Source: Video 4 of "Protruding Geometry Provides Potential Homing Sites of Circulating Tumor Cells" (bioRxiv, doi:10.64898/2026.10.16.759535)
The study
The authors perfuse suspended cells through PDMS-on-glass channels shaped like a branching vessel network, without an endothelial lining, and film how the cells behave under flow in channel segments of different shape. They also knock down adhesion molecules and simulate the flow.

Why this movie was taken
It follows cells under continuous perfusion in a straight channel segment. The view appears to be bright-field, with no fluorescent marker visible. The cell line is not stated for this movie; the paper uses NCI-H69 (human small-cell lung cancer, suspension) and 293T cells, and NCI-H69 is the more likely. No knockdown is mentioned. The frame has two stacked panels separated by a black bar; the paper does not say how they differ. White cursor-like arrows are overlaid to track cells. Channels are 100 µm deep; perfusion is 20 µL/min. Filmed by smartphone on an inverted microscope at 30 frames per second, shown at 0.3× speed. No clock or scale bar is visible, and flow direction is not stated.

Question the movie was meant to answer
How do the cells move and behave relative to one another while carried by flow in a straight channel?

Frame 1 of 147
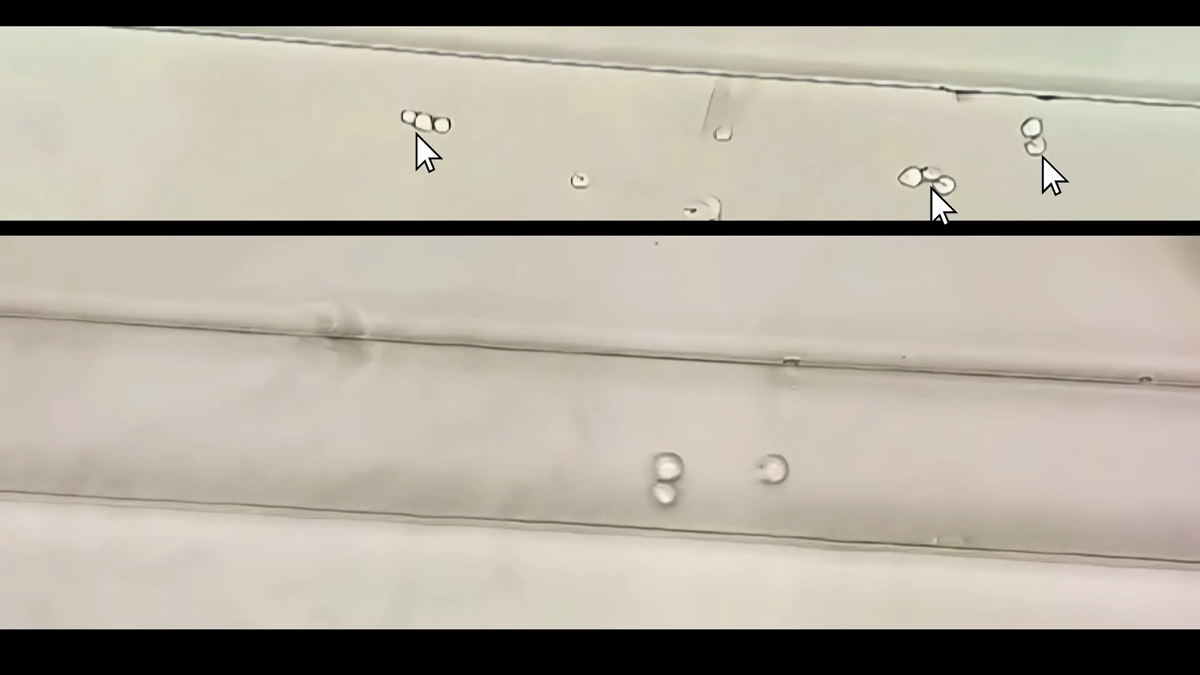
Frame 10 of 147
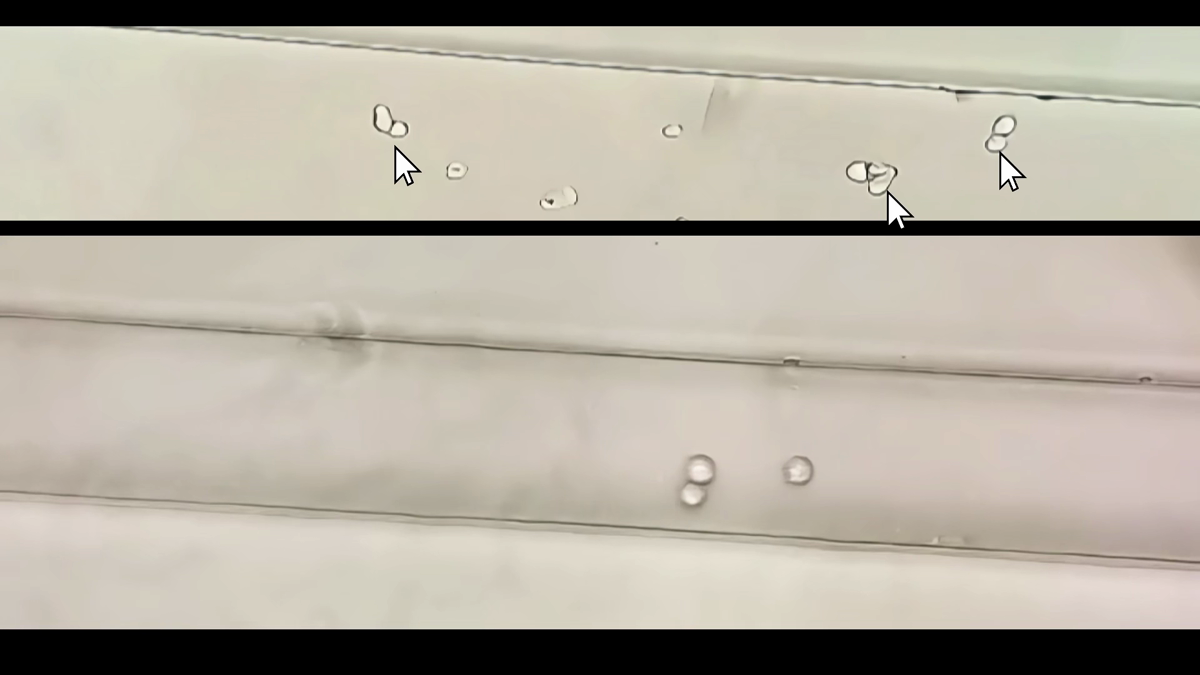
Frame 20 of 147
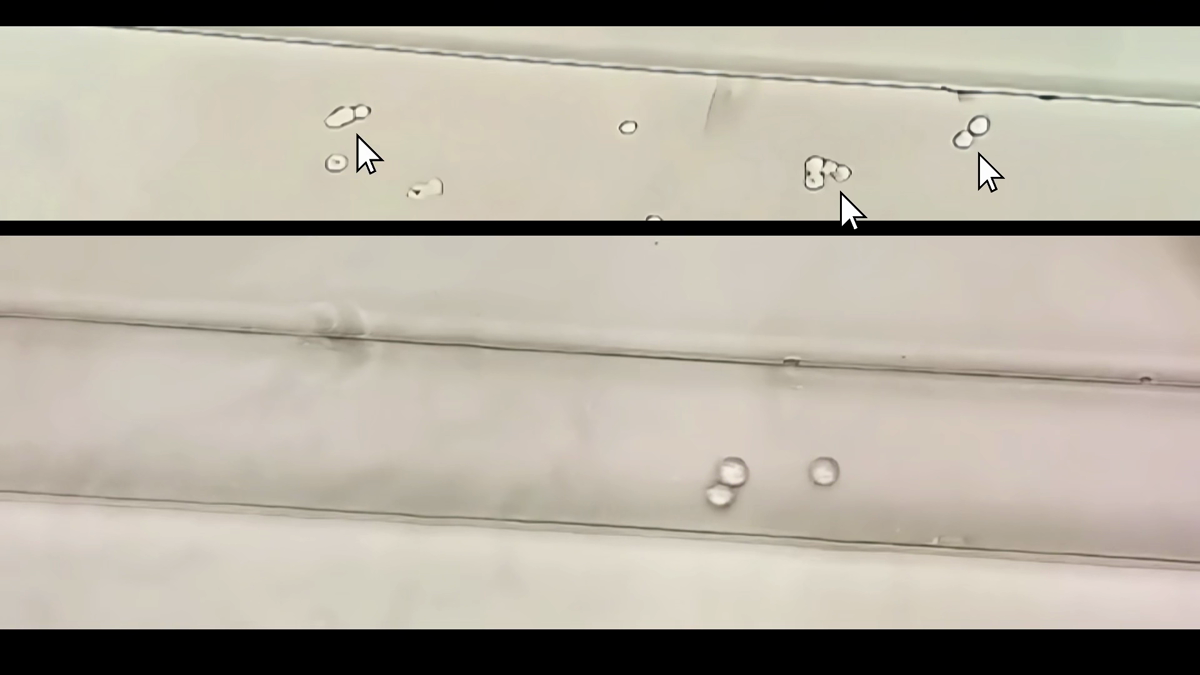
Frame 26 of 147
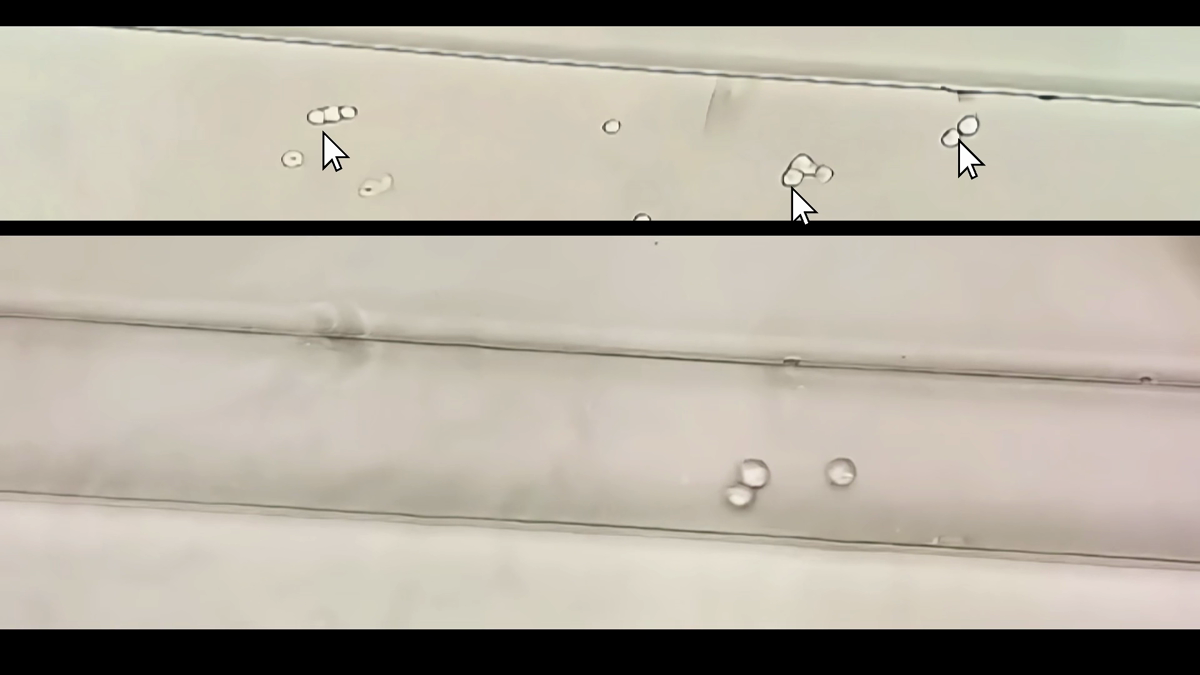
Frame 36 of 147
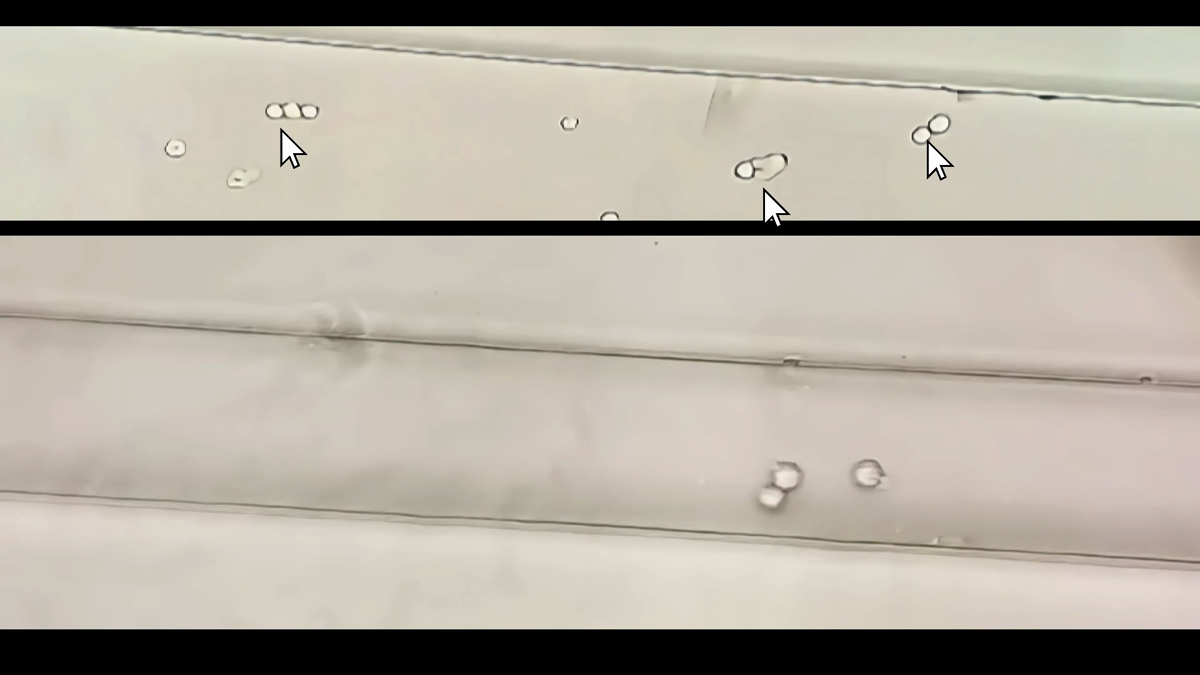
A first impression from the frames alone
Attached body works as a rotation clock and places the cell just above the floor. Seen: the body is on the trailing side near frame 1, leading at about 36-60, crosses the face near 73, is trailing again at about 78-100, and is leading at 133. That is one turn in roughly 85-90 frames, during which the cell advances roughly 8 of its own diameters. Established: a free sphere in simple shear turns at half the shear rate, so travel per turn is about 4 pi times its height above the wall. Pure rolling without slip would give about pi diameters. Inference: the centre lies only about 0.6-0.7 diameter from the floor, so the cell slides and turns in a thin near-wall layer. This ratio needs neither a scale bar nor a trusted playback speed. The visible crossing runs leading to trailing, as expected for the floor-facing side seen from below, while both return passages are indistinct. The result means the closing pair meets in wall-dominated flow, not mid-stream.

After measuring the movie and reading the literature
A turning cell shows it skims a wall
In one flowing tumour cell, followed for about one and a third turns, a small bump comes round once for every nine to ten cell diameters travelled, which places that cell roughly one diameter or less from the channel's top or bottom wall, probably the floor, neither gripping it nor floating mid-stream.

Height was never measured directly: there is no focus series, side view or second marked cell. Everything below concerns one cell, about 1.3 turns, in one movie; three other movies offered no test.

Fluid near a wall moves faster with height, so it turns the cells it carries. A free sphere turns at half the local shear, and the distance covered per turn tells how far it is from the wall. One cell in the lower panel carries a small body that makes its turning visible.

The turning is real. About 44 of 147 frames are distinct. The body trails, disappears, emerges in front, crosses the face backwards, trails, disappears and emerges again looking the same. One turn takes about 100 frames, or 93 from the visible arc alone, and covers 9-10 cell diameters. The first reader's 85-90 frames and 8 diameters are both low.

The near-wall reading holds for this cell. Gripping rolling would give 3.1 diameters per turn; mid-depth drift about 75, with spin in the image plane. The spin axis is tilted only 5-10 degrees from horizontal, where the duct solution predicts 6 degrees near the floor and 90 at mid-depth. Height is less sure: 0.64 diameter from the duct, 0.76 from simple shear, 0.89 if cells turn faster than classical theory, as published measurements say. The claimed 0.6-0.7 is too precise; 0.6-0.9 is safer.

Some measurements count against a tidy picture. The cell speeds up by 36% along its path, yet its turning fits uniform time better than uniform distance. The neighbouring doublet's 127-frame period is 3-12% longer than predicted from the same shear. Floor rather than ceiling rests on Methods stating an inverted microscope, while Fig. 1A draws it upright.

The paper mentions neither rotation nor height in the passages searched and models flow in two dimensions. Fig. 5C presents this event as aggregation; Fig. 4 does not show it. In this one event the doublet is 17% faster and does not speed up relative to the single cell as the gap closes. That is compatible with simple catch-up, but the cause is untested, and the pair leaves the field at contact.

Marked spheres and cells have been timed this way before. What is left is a scale-free placement of one cell, hence modest interest.

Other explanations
1. Adhesive rolling without slip: needs 3.1 D per turn; 9-10 seen. Excluded for this cell. 2. Touching, force-free sphere: about 6.3 D per turn in classical theory; a gap is favoured, but its size (about 0.1-0.4 D) is calibration-dependent. About 7%. 3. Mid-depth cell: needs about 75 D per turn and spin about the viewing axis. Excluded if turning is passive. 4. Side-wall shear as main cause: spin would lie in the image plane; only 5-10 deg tilt. Excluded. 5. Ceiling: travel and tilt are mirror-symmetric; only the leading-to-trailing direction of the sharp crossing plus an inverted objective selects the floor. About 15%. 6. Another feature at f133, or a compression artefact: the f23-33 sequence repeats at f123-136. Under 3%. 7. Bleb growing and retracting: would not cross the face and repeat in phase. Under 3%.

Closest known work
PMC4968475 (opened), nearest: translation and rotation of free Janus spheres measured near the floor of a 100 um channel, and older data on 12 um lymphoid cells timed by surface patterns. Same: turning read from a mark, same depth, similar shear. Differs: gap is assumed and used to test theory; not tumour cells. It also reports rotation about 1.5 times the classical value, which counts against a precise height here. PMC10145537 (opened at passages): tumour cells and doublets spinning in a microchannel, read from dark surface spots; kayaking doublets. Differs: inertial flow, lateral position rather than height. PMC12198726: abstract only, simulated Janus particle near a wall in shear. Left as new: only the use of one chance mark to place a cell in this device near a horizontal wall.

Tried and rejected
Period of 85-90 frames (93-102 found). Linear-shear height as final answer (channel only 5.5 D wide, so a duct solution was used). Travelled distance as a better clock than time: not supported over the whole record (rms 1.6 against 1.0 px; doublet 1.6 against 1.2). Self-similarity alone (peak weak). Upper-panel right doublet: orientation reverses near f5, f64 and f103 by eye, unequal halves and cursor overlap, so qualitative only and not counted. First wall detection caught the frame edge; repeated in a check. Other movies: no usable marked cell.

